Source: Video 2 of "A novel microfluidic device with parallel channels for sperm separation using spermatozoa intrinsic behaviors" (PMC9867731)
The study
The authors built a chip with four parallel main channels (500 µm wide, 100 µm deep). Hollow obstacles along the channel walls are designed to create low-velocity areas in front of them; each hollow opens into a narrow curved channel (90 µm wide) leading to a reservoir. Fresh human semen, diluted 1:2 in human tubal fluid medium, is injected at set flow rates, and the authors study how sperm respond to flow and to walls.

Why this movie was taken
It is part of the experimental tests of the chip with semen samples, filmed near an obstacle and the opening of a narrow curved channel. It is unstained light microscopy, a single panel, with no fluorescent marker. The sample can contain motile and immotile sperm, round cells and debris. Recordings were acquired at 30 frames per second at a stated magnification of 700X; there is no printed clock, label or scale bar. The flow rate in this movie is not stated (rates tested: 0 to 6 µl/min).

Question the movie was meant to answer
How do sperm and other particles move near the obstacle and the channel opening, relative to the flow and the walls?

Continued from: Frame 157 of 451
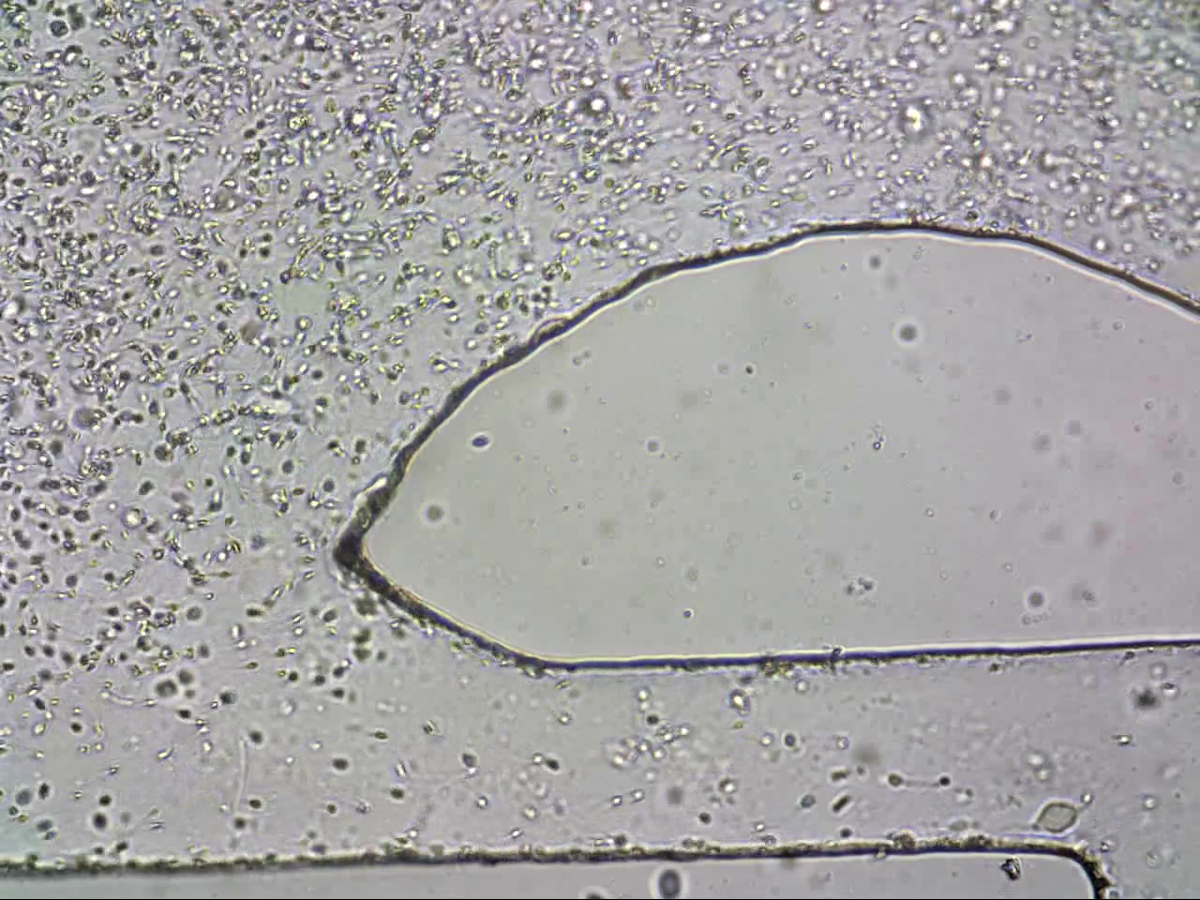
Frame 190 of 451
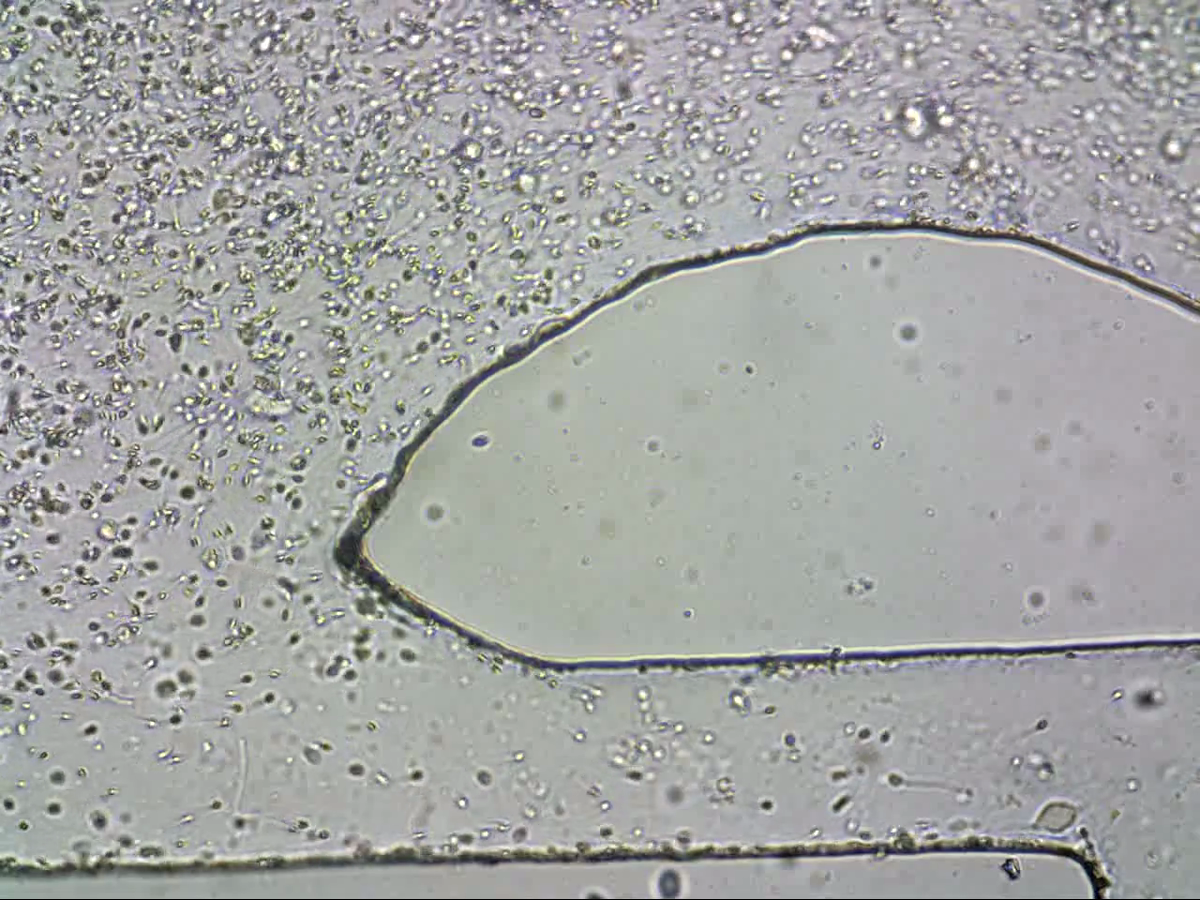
Flow and adhesion sort the cells of the main channel: those free in the fluid are carried along, and those stuck to a surface stay. Over 1.1 s, a rounded body, probably a round cell, appears to travel from upstream toward the nose side at about 55 µm/s on my earlier scale, and free heads off the nose drift at about 45. Two pale round cells in the crowded channel hold still, as does the clump off the nose, while small sperm change neighbours around them and fill a former cell-free patch. Swimming probably adds to this mixing. Beside the anchored body at the crest, a second bright body has arrived; it may be passing or sticking.

In the side passage, the head that overlay the tethered sperm's filament crosses it without pausing and swims on, so it was never snagged. The filament stays straight and shows no visible beat; its direction says little about flow if the whole cell is stuck down. About 23 heads move inward along the far wall at nearly 25 µm/s, with one going out, while interior sperm cross in both directions at up to 60 µm/s.

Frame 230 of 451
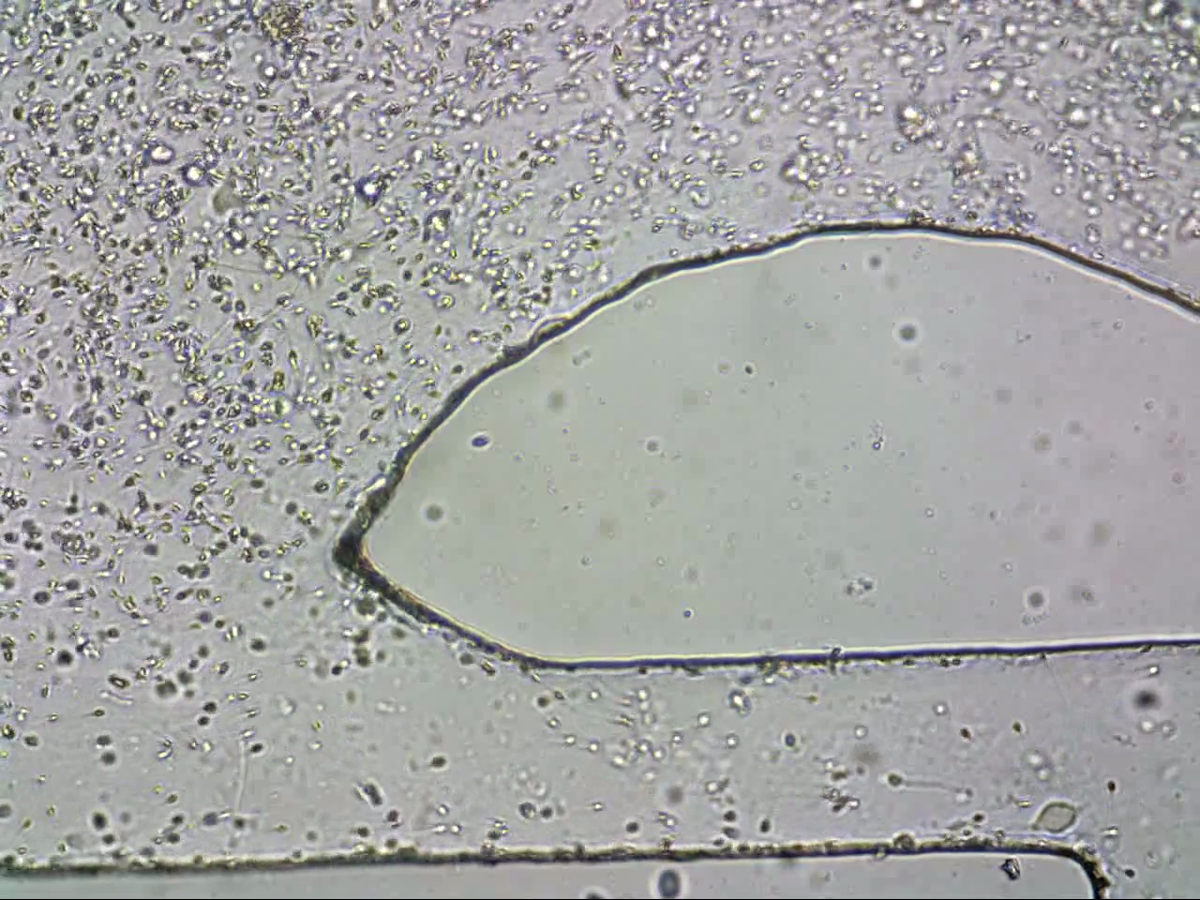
The stream is still carrying round bodies past the crest and toward the nose side, but it slackens late in this interval. Free heads off the nose fall from about 45–50 µm/s to near 33 at about 7.4 s, then begin to recover. A bright ringed body, probably a round cell, travels roughly 35 to 40 µm in 1.1 s on my earlier scale, and it and two bright bodies farther off also take shorter steps at the end. Because bodies in different places slow together, a brief dip in the driving flow is more likely than separate adhesion events.

Sperm in the side passage keep their pace through the dip, as self-propelled cells would. One with a visible tail swims head first into the flat face at about 50 µm/s, its tail trailing behind. Along the far wall about 26 heads move inward and three outward; other sperm leave at up to 65 µm/s.

The second body at the crest has gone, so it was passing rather than sticking; its neighbour remains anchored. A pale body among the crowded sperm also holds, as do the tethered sperm and the diamond-shaped body.

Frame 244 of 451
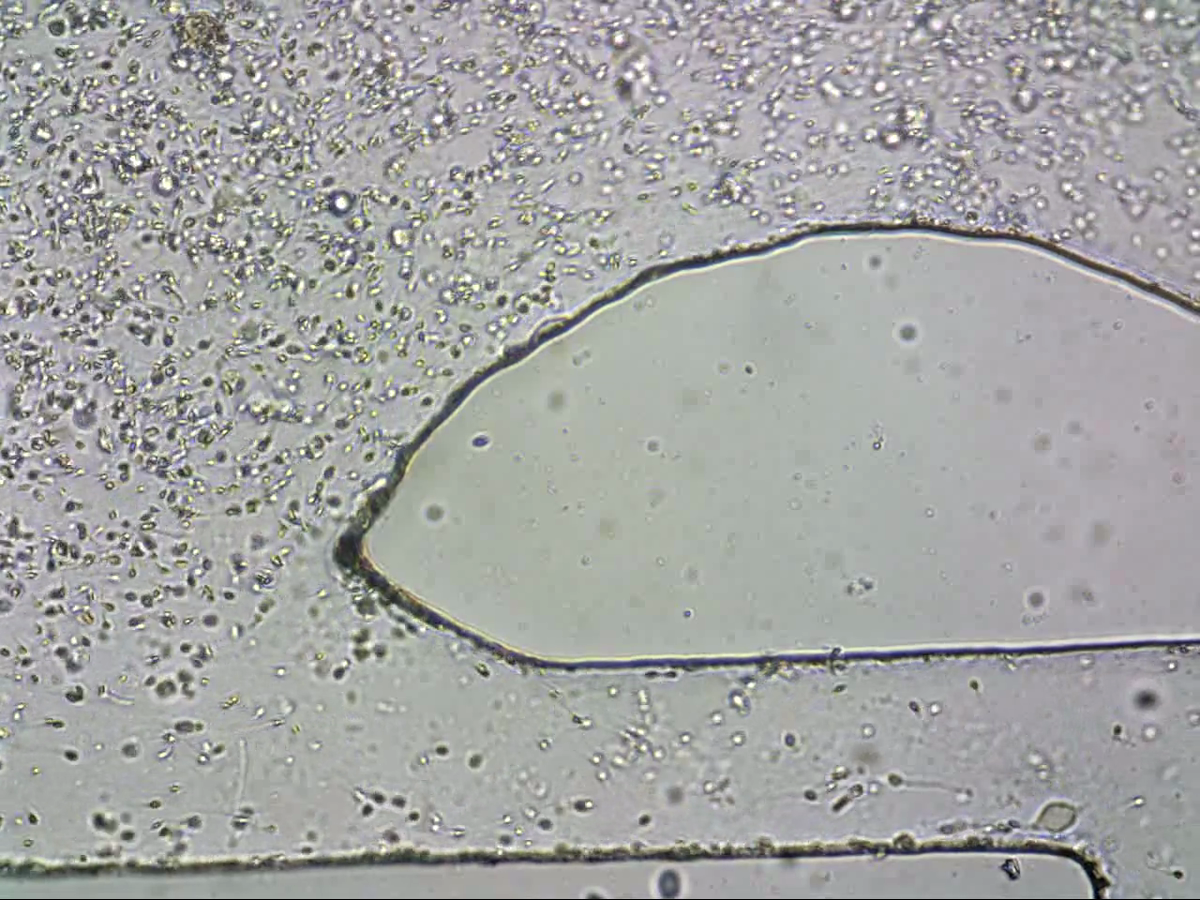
The stream recovers its speed, while individual cells still travel at rates that probably reflect where each one rides in the channel. Free heads off the nose quicken from under 40 to about 50 µm/s. A granular aggregate far from the obstacle, perhaps clumped cells or debris, travels almost 40 µm in 0.47 s, about 80 µm/s on my earlier scale. The ringed body nearer the nose covers only about 16 µm, near 34 µm/s, and two bright round bodies beside it keep pace. The aggregate is probably nearer mid-depth, and the others nearer the floor or ceiling. The general recovery supports a temporary dip in flow just before. Pale bodies off the nose hold still.

In the side passage, sperm with visible tails point both inward and outward, matching their two-way swimming. Along the far wall all 17 or so moving heads go inward, at about 25 µm/s; elsewhere about a dozen move inward and half as many outward, some near 65 µm/s. The wall thus biases direction more than any common alignment to flow inside the passage does. The tethered sperm still holds its tail straight.

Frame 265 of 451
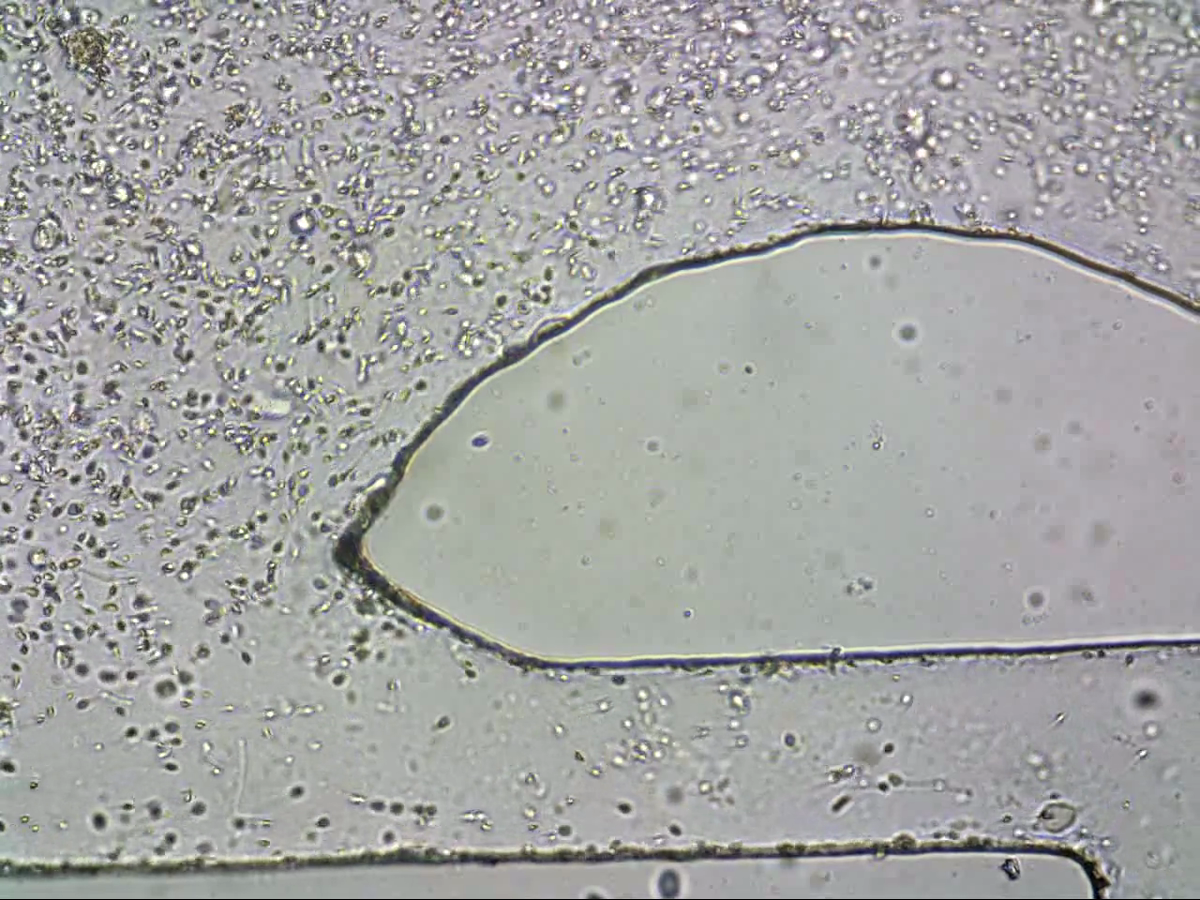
The stream past the obstacle now runs steadily, with free heads off the nose at about 50 µm/s. The granular aggregate travels about 55 µm in 0.7 s, averaging 75 to 80 µm/s on my earlier scale, in even steps from one recorded image to the next. The ringed body nearer the nose covers about 20 µm, also evenly. Their lasting difference in speed fits different depths in one steady flow.

Pale bodies among the crowded sperm, and the clump off the nose, hold still, so adhesion withstands this drag. In the side passage, the tethered sperm and diamond-shaped body also hold.

Free sperm there keep to their own courses. About 21 heads advance inward along the far wall at roughly 23 µm/s, with one going out. In the interior some 16 move inward and 8 outward, the fastest at about 65 µm/s, and one runs from deep in the passage toward the flat face. Such two-way traffic is the mark of propelled cells. More sperm enter than leave in this interval, and the far wall carries most of that excess.

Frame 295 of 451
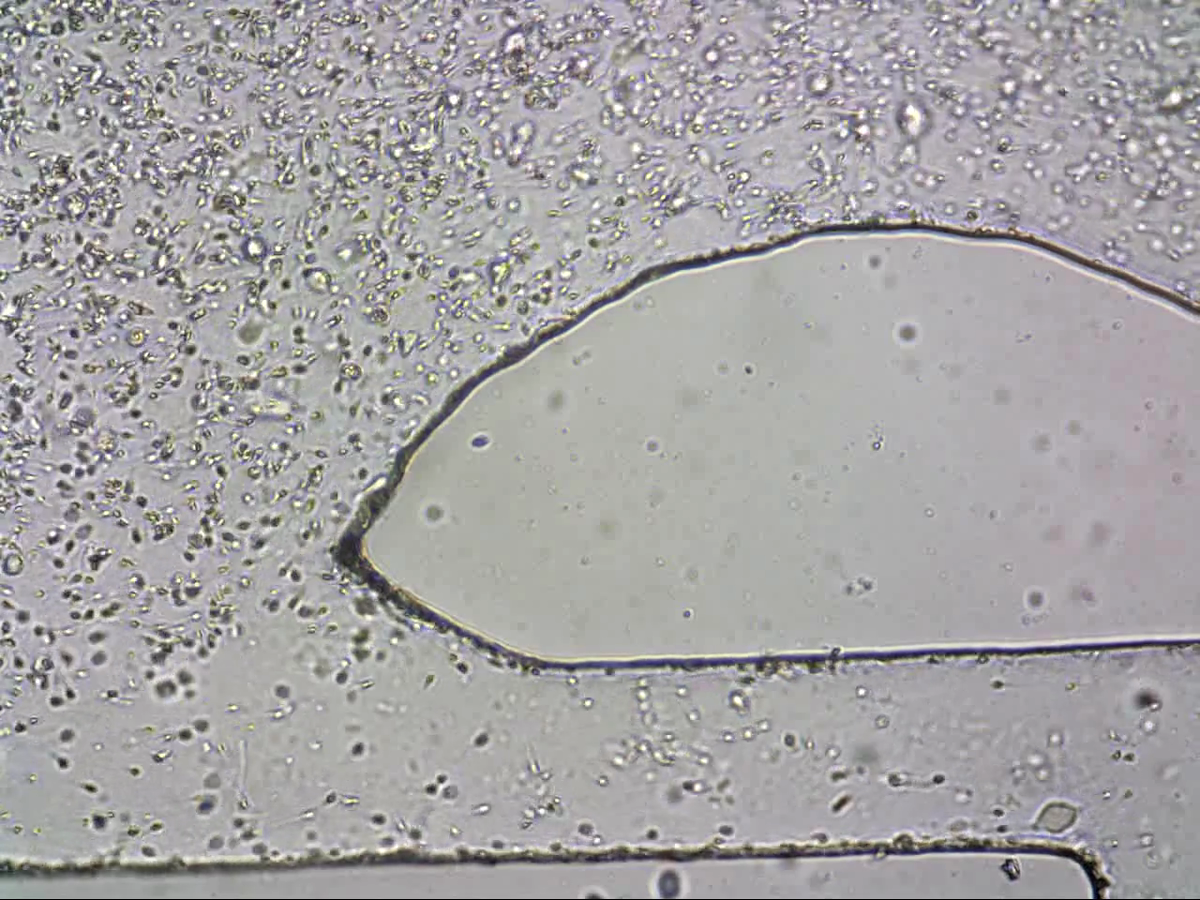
The stream keeps an even drift: free heads off the nose hold close to 48 µm/s throughout. Over 1 s the ringed body off the obstacle travels about 26 µm and its round neighbour about 21 µm, in modest steps on nearly parallel paths. The faster granular aggregate averages roughly 70 µm/s before leaving the field.

Grey bodies among the crowded sperm hold still, as do the clump off the nose and the body at the crest, while small heads change neighbours around them. Adhesion still sets these apart, with swimming probably adding to the mixing.

In the side passage, another dark head meets the tethered sperm's tail, but it moves along the filament at over 40 µm/s without slowing, so the tail is no obvious obstacle. Along the far wall about 25 heads advance inward at roughly 27 µm/s and none goes out. One sperm swims straight from the interior to the flat face, deeper in, at about 60 µm/s, while others leave equally fast. Inward traffic now exceeds outward mainly because of the wall lane, as boundary-following would produce.

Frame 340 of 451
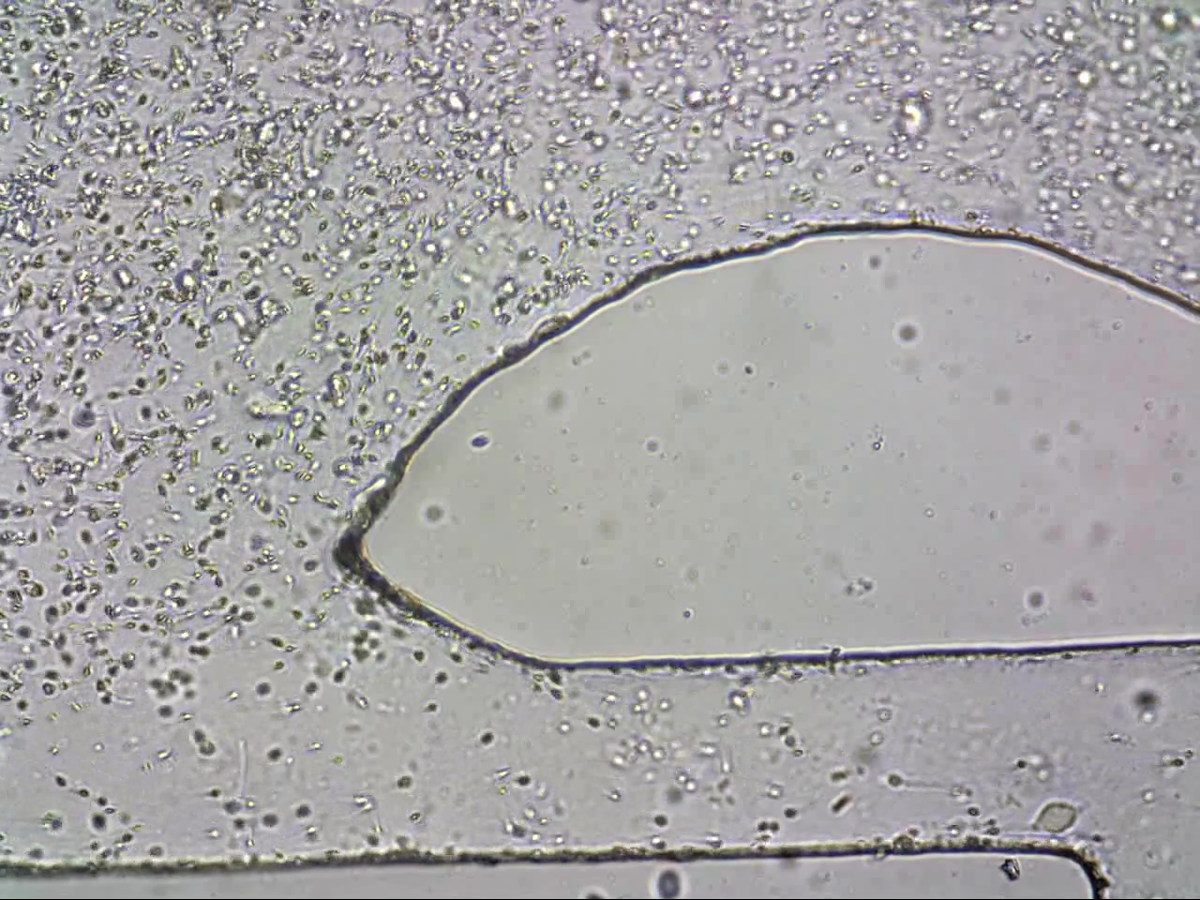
The main stream briefly falters, and sperm in the side passage take no notice. Near 10.5 s, free heads off the nose drop from about 45 to 22 µm/s and recover within half a second; bodies farther upstream slow as well, so the driving flow itself probably dipped. Swimmers in the passage hold their pace throughout. This is the clearest sign yet that flagella, rather than the stream, move them.

Along the far wall about 25 heads advance inward at roughly 20 µm/s and two go out. In the interior about as many leave as enter. One sperm, head leading and tail trailing, crosses some 150 µm outward at about 85 µm/s, which no inward current would allow unless it swam much faster.

Over 1.5 s the ringed body off the obstacle drifts about 35 µm, near 24 µm/s, while a bright elongated body passes at about 50 to 55 µm/s, perhaps nearer mid-depth. The clump off the nose, a round body among the crowded sperm and a small knot of heads near the passage mouth hold still. The head that met the tethered sperm's tail has gone.

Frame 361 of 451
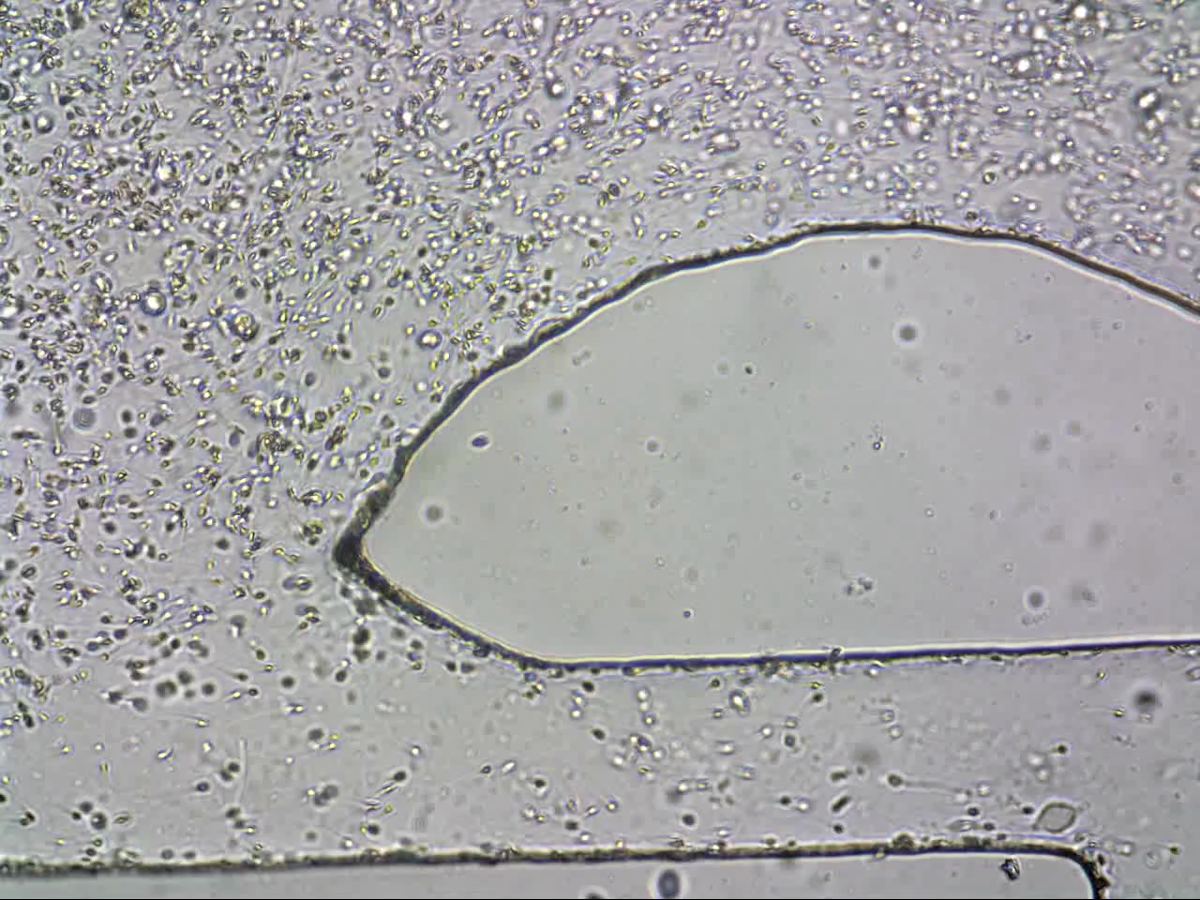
The stream has recovered fully and runs evenly, with free heads off the nose near 49 µm/s. Over 0.7 s the ringed body off the nose drifts about 20 µm on my earlier scale, in similar steps. A bright elongated body farther upstream and a round cell arriving along the obstacle's upper face travel faster, at several tens of micrometres per second, probably nearer mid-depth. The grey round body among the crowded sperm, the body at the crest and the clump off the nose hold position, so adhesion withstands the drag.

In the side passage, sperm use the walls as routes in both directions. About 12 heads move inward along the far wall at roughly 20 µm/s, and four outward. One sperm swims from the mouth to the start of the flat face at about 50 µm/s; another leaves that same corner and crosses inward toward the far wall at about 60. Meanwhile a dozen others travel outward, the fastest near 70 µm/s. The tethered sperm, the diamond-shaped body and the knot near the mouth hold. Entering and leaving nearly balance away from the far wall, so there is no clear accumulation here.

